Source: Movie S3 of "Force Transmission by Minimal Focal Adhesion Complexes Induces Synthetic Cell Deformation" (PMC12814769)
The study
The authors build a cell-free system from giant unilamellar vesicles (GUVs) whose membrane contains PIP2 and integrin β1 tails. Kindlin-2, talin-1, FAK, paxillin, zyxin and VASP are added from outside in steps to form focal adhesion-like protein complexes, then actin is polymerized on the vesicle.

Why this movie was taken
It belongs to the test in which purified human nonmuscle myosin IIa is added after the actin has assembled. The paper uses 0.05 or 0.5 µM myosin; which one is used here is not stated. Four panels show the same field; judging by the paper's colour scheme, left to right: integrin β1 tails (grey), paxillin marking the protein complexes (magenta), actin (yellow), and a magenta/yellow merge. Fluorescence microscopy, probably z-projections. Six frames, with a printed clock from 0 to 15 min; 0 is probably the time of myosin addition. Scale bar 10 µm.

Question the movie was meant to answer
What happens, if anything, to the vesicle, the protein complexes and the actin after myosin is added?

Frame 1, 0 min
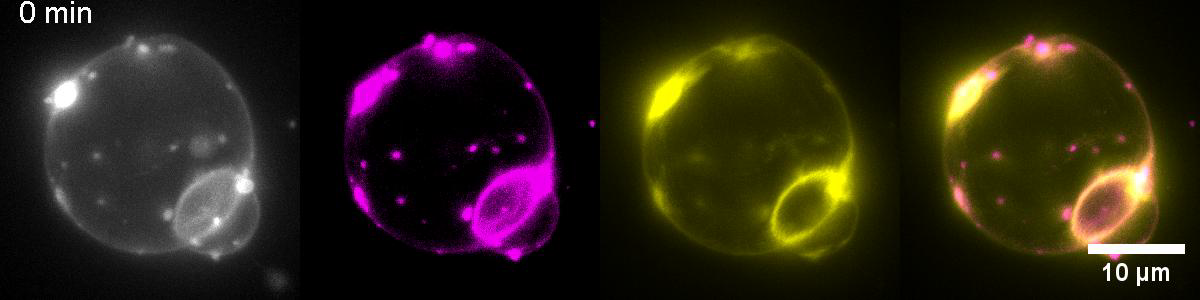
The system is a minimal outside-in model of a focal adhesion. In cells, talin and kindlin bind integrin β tails and PIP2 at the membrane, FAK and paxillin join them, and zyxin and VASP help link the complex to actin and promote filament growth. Here the integrin tails face outward on a vesicle about 22 µm across, so both the complexes and the actin assemble on its outer surface. Nonmuscle myosin IIa, if assembled into bipolar filaments and supplied with ATP, can slide actin filaments past each other. The experiment asks whether that pulling is passed through the complexes to the membrane.

At the start, the complexes and actin are already in place. Paxillin is concentrated in many separate puncta and a few large patches, over a faint continuous rim. One large patch on the vesicle edge is also rich in integrin tails and actin, as expected if clustered receptors recruit adaptors and filaments. The small puncta on the vesicle's face carry weak actin, only about 10 to 30% above their surroundings, so filaments are attached there too but far more sparsely. A smaller oval membrane compartment at the opposite side is ringed by strong actin and paxillin, and a thin membrane cap bulges outward beyond it. It is probably an adhering or partly enclosed vesicle, and the ring may mark the rim of the contact. The main vesicle is still round, showing no large-scale deformation. Myosin is unlabelled, so its binding cannot be seen directly, and one frame cannot show whether contraction has begun.

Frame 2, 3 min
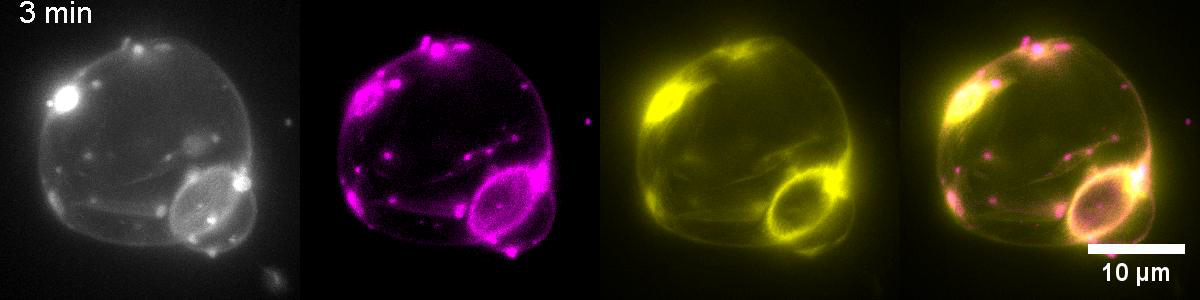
The vesicle is losing its round shape, as expected if myosin has begun to pull on actin that is anchored to the membrane. The rim near an elongated paxillin-rich plaque now juts out by about 0.7 µm as a blunt corner, while the rim below it has been drawn in by about 0.5 µm. A long crease runs from beside that plaque to a paxillin- and integrin-rich knob on the small compartment, passing close to a smaller punctum on the way. Integrin tails and paxillin mark it, and faint, broad actin strands run along it, so it is probably a membrane fold between complexes linked by actin.

Farther up the vesicle's face, thin straight actin fibres have become clearer, with integrin tails and paxillin along part of them. One paxillin punctum has moved about 1 µm, bringing a row of three onto one line with faint paxillin between them. The complexes are probably pulled into line by a tightening bundle. The large actin-rich patch has also shifted almost 1 µm inward from the edge, so it is a yielding anchor rather than a fixed one. The ring of the small compartment keeps its long axis, while its short axis grows slightly, as a tilting contact would look.

Osmotic volume loss or continued actin bundling could also contribute: a crease needs spare membrane area, and this movie alone contains no myosin-free comparison.

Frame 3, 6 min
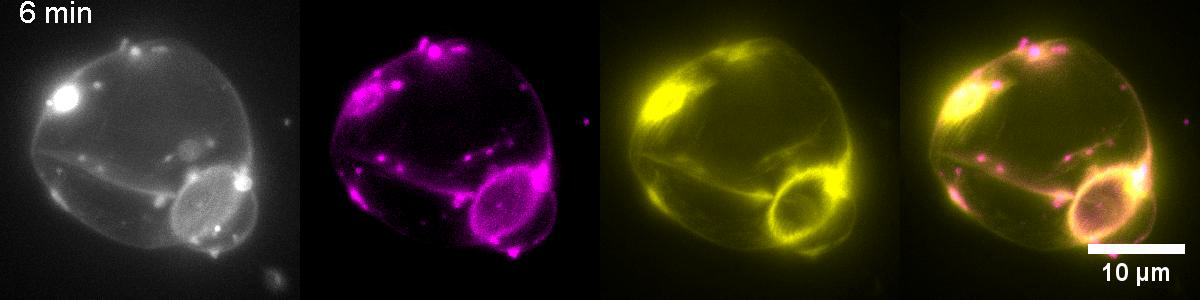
The fold is travelling across the vesicle as it sharpens, probably because actin–adaptor bundles along it are still tightening. Its compartment end stays near the ring, but its rim end has moved about 6 µm along the vesicle edge toward the big actin-rich patch, passing the paxillin-rich plaque it had started beside. It now cuts diagonally from a new corner to the small compartment, setting off a smaller lower lobe from the rounder upper one. The earlier bulge beside the plaque has been drawn in by more than 1 µm, while the rim at the new corner juts outward by about 0.7 µm, so this is uneven reshaping rather than uniform shrinkage.

Integrin tails, paxillin and actin share the fold, so membrane and attached network are changing shape together. The paxillin punctum close to the earlier crease, if it is the same one, has been carried about 3.5 µm with it and now sits beside another that moved only half a micrometre. The rim plaque also shifted by well under a micrometre, so the corner is a shape that passed along the membrane rather than a piece of membrane dragged along the rim.

Actin and paxillin have strengthened where the fold meets the compartment, partly because the nearby knob moved over 1 µm toward that junction. The big actin-rich patch stays put, with fibres splaying from it toward the fold. The row of three puncta mostly barely moved, so that bundle is no longer visibly shortening. Localized contraction fits best, though volume loss could supply the spare membrane.

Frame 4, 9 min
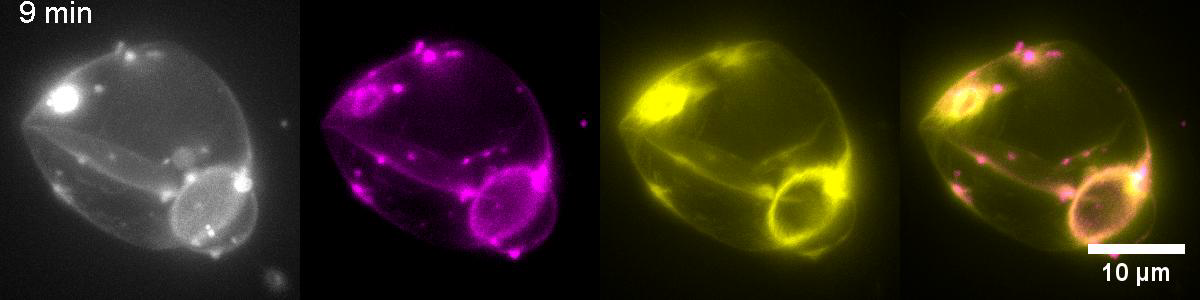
The actin-coated membrane is now being drawn into a tapered, faceted shape, probably as tension focuses along a few bundles. The corner beside the big actin-rich patch has sharpened into a point and shifted roughly 3 µm, mostly toward the patch and slightly outward, while the rim leading away from it has straightened and moved inward by about 1 µm. Simple shortening of the diagonal band should pull that point inward, so contraction elsewhere may be squeezing the vesicle lengthwise, or stiffening actin bundles may be propping it out.

The fold has opened into a strip with two edges that diverge from the point. The strip is brighter than the lower lobe in integrin tails, paxillin and actin, as overlapping layers of membrane would be. Actin is strongest along the lower edge, where it forms a distinct bundle: at the nearly stationary punctum on that edge it has risen by about half since 6 min, against about 15% in the upper lobe. Filaments are therefore probably being gathered into the fold. The fainter upper edge continues toward the row of nearly stationary puncta.

The second punctum, by contrast, moved about 2 µm into the strip, so complexes shift unequally as the membrane folds. The knob at the small compartment moved about 1 µm and has merged with the bright junction, so that end is an anchor that yields. Volume loss could supply slack, but would not by itself explain this directed tapering.

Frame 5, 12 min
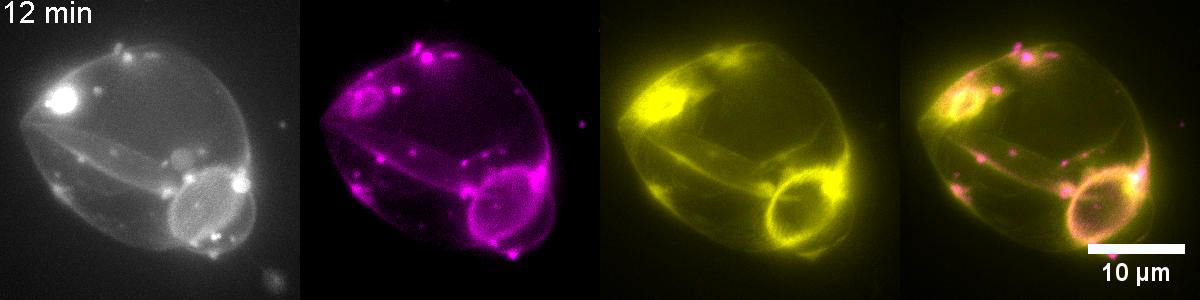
The vesicle's reshaping has nearly stalled, so the pull of the actin network is probably now close to balanced by membrane tension and the enclosed volume. The pointed corner, straightened rim and two-edged fold all persist, with the rim moving by no more than about 0.2 µm, and the row of paxillin puncta and the large actin-rich patch move only by about the small shift shared by the whole field.

What remains is local: the punctum between the fold's edges moves roughly 0.7 µm toward the upper lobe relative to that row, and the knob at the junction with the small compartment follows by about 0.5 µm. The fold therefore still seems to be settling, and the junction continues to yield slightly.

Contraction has not visibly torn complexes off the membrane or gathered the actin into one cluster. The shape could be held by continuing myosin tension, or kept by stiff actin bundles after ATP runs low or sliding jams; these frames cannot distinguish them. A volume loss that has reached equilibrium could also contribute to the plateau.

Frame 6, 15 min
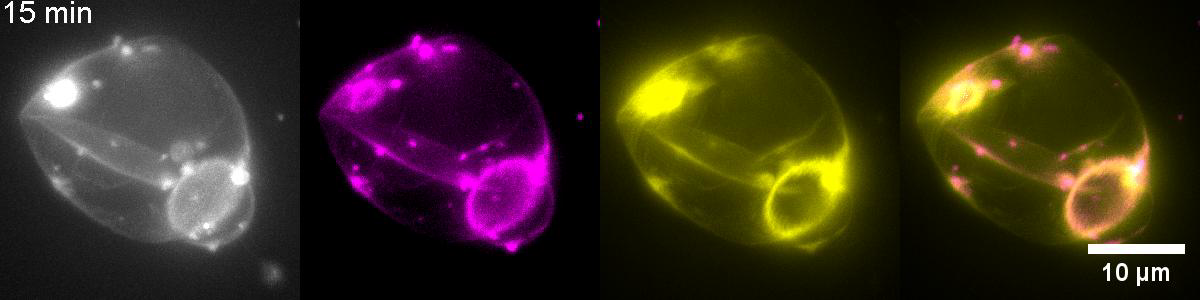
The actin-coated vesicle holds its tapered, folded shape, so its forces remain close to balanced. Its puncta, fold and outline all shift together by about 0.8 µm, and a particle off the vesicle moves with them, so this is drift of the whole field rather than movement of the vesicle. Relative to that drift, the punctum inside the fold and the junction with the small compartment shift by less than 0.2 µm, which is within the measurement error. The settling seen over the previous interval has therefore ended or become too small to see.

Paxillin looks brighter in the large patch, along the fold edge and around the small compartment, and actin and integrin tails brighten slightly as well. The off-vesicle particle also gains paxillin signal at the same moment, so a change in focus or detection explains this better than fresh recruitment to the complexes.

Over 15 min, most reshaping came in the first 9. The complexes stayed attached to membrane and actin, consistent with their transmitting myosin tension, though without a myosin-free comparison this movie cannot prove myosin as the cause.

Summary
Integrin β1 tails and PIP2 on the vesicle surface recruit adaptor complexes, which link actin to the membrane. Myosin sliding that actin should therefore load the complexes and deform the vesicle. At 0 min the main vesicle was round, with scattered paxillin puncta carrying weak actin, one large actin-rich patch and an actin-ringed smaller compartment. By 3 min a crease ran from beside a paxillin-rich plaque on the rim to a knob on the compartment, and the rim jutted out beside the plaque. By 6 min the rim end of the fold, and the corner with it, had moved about 6 µm along the edge toward the large patch. By 9 min the vesicle had tapered to a point there, its flank had come in by nearly 2 µm, and the crease had become a two-edged fold with an actin bundle along its lower edge. At 12 min only local settling remained, and at 15 min only drift and a brightness change. The large patch and the compartment junction probably acted as anchors that yielded by a micrometre or two. One punctum travelled several micrometres with the fold, while others barely moved. The early plateau suggests a force balance, jammed sliding or spent ATP.

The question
After the probable myosin addition, the vesicle changed from round (0 min) to creased (3 min) and to pointed and folded (9 min), then held that shape (12 and 15 min). Actin thickened along the fold: at a punctum on its lower edge the signal about doubled by 9 min, against a rise of less than half in the upper lobe. It did not collapse into one cluster. The complexes stayed on the membrane, and none visibly detached. The movie answers clearly what happened and partly why. Membrane, paxillin and actin deforming along the same lines supports contraction transmitted through the complexes. In liposomes with actin inside, cortex contraction without membrane linkers mostly left the shape unchanged (PMC12139798), which fits a need for coupling. In the paper's movie of actin assembly before myosin, another vesicle stayed round for 20 min as an actin network formed, so assembly alone need not fold the membrane. A second vesicle given myosin also crumpled, though it was still changing at 15 min and already had folds at 0 min. However, myosin is unlabelled, and neither a matched myosin-free addition nor a volume measurement is shown. Osmotic slack could contribute.

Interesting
1. The corner travels around the rim while the rim plaque and most nearby puncta move less than 1 µm. It is therefore a fold passing through the membrane, not a piece of membrane being dragged. It comes to rest beside the large actin patch, which may pin it. The movement is clear, the pinning is a guess. Frequent three-dimensional imaging and laser ablation of the patch would test it.

2. The corner ends farther out than the original rim and stays sharp, which simple shortening of the fold would not produce. Stiff actin bundles may prop it out, or contraction elsewhere may squeeze the vesicle lengthwise. The shape change is certain, the cause is not. Blebbistatin, laser cutting of bundles and late actin depolymerization would help separate them.

3. The ring of the smaller compartment keeps a long axis of about 8.3 µm while its short axis grows from about 4.8 to 5.7 µm, mostly by 9 min, as the main vesicle folds. A round contact tilting toward the viewer would look like this, so real rounding is doubtful. The matching time course suggests that the fold pulls on the contact, but that is a guess. Three-dimensional imaging and cutting the junction would test it.

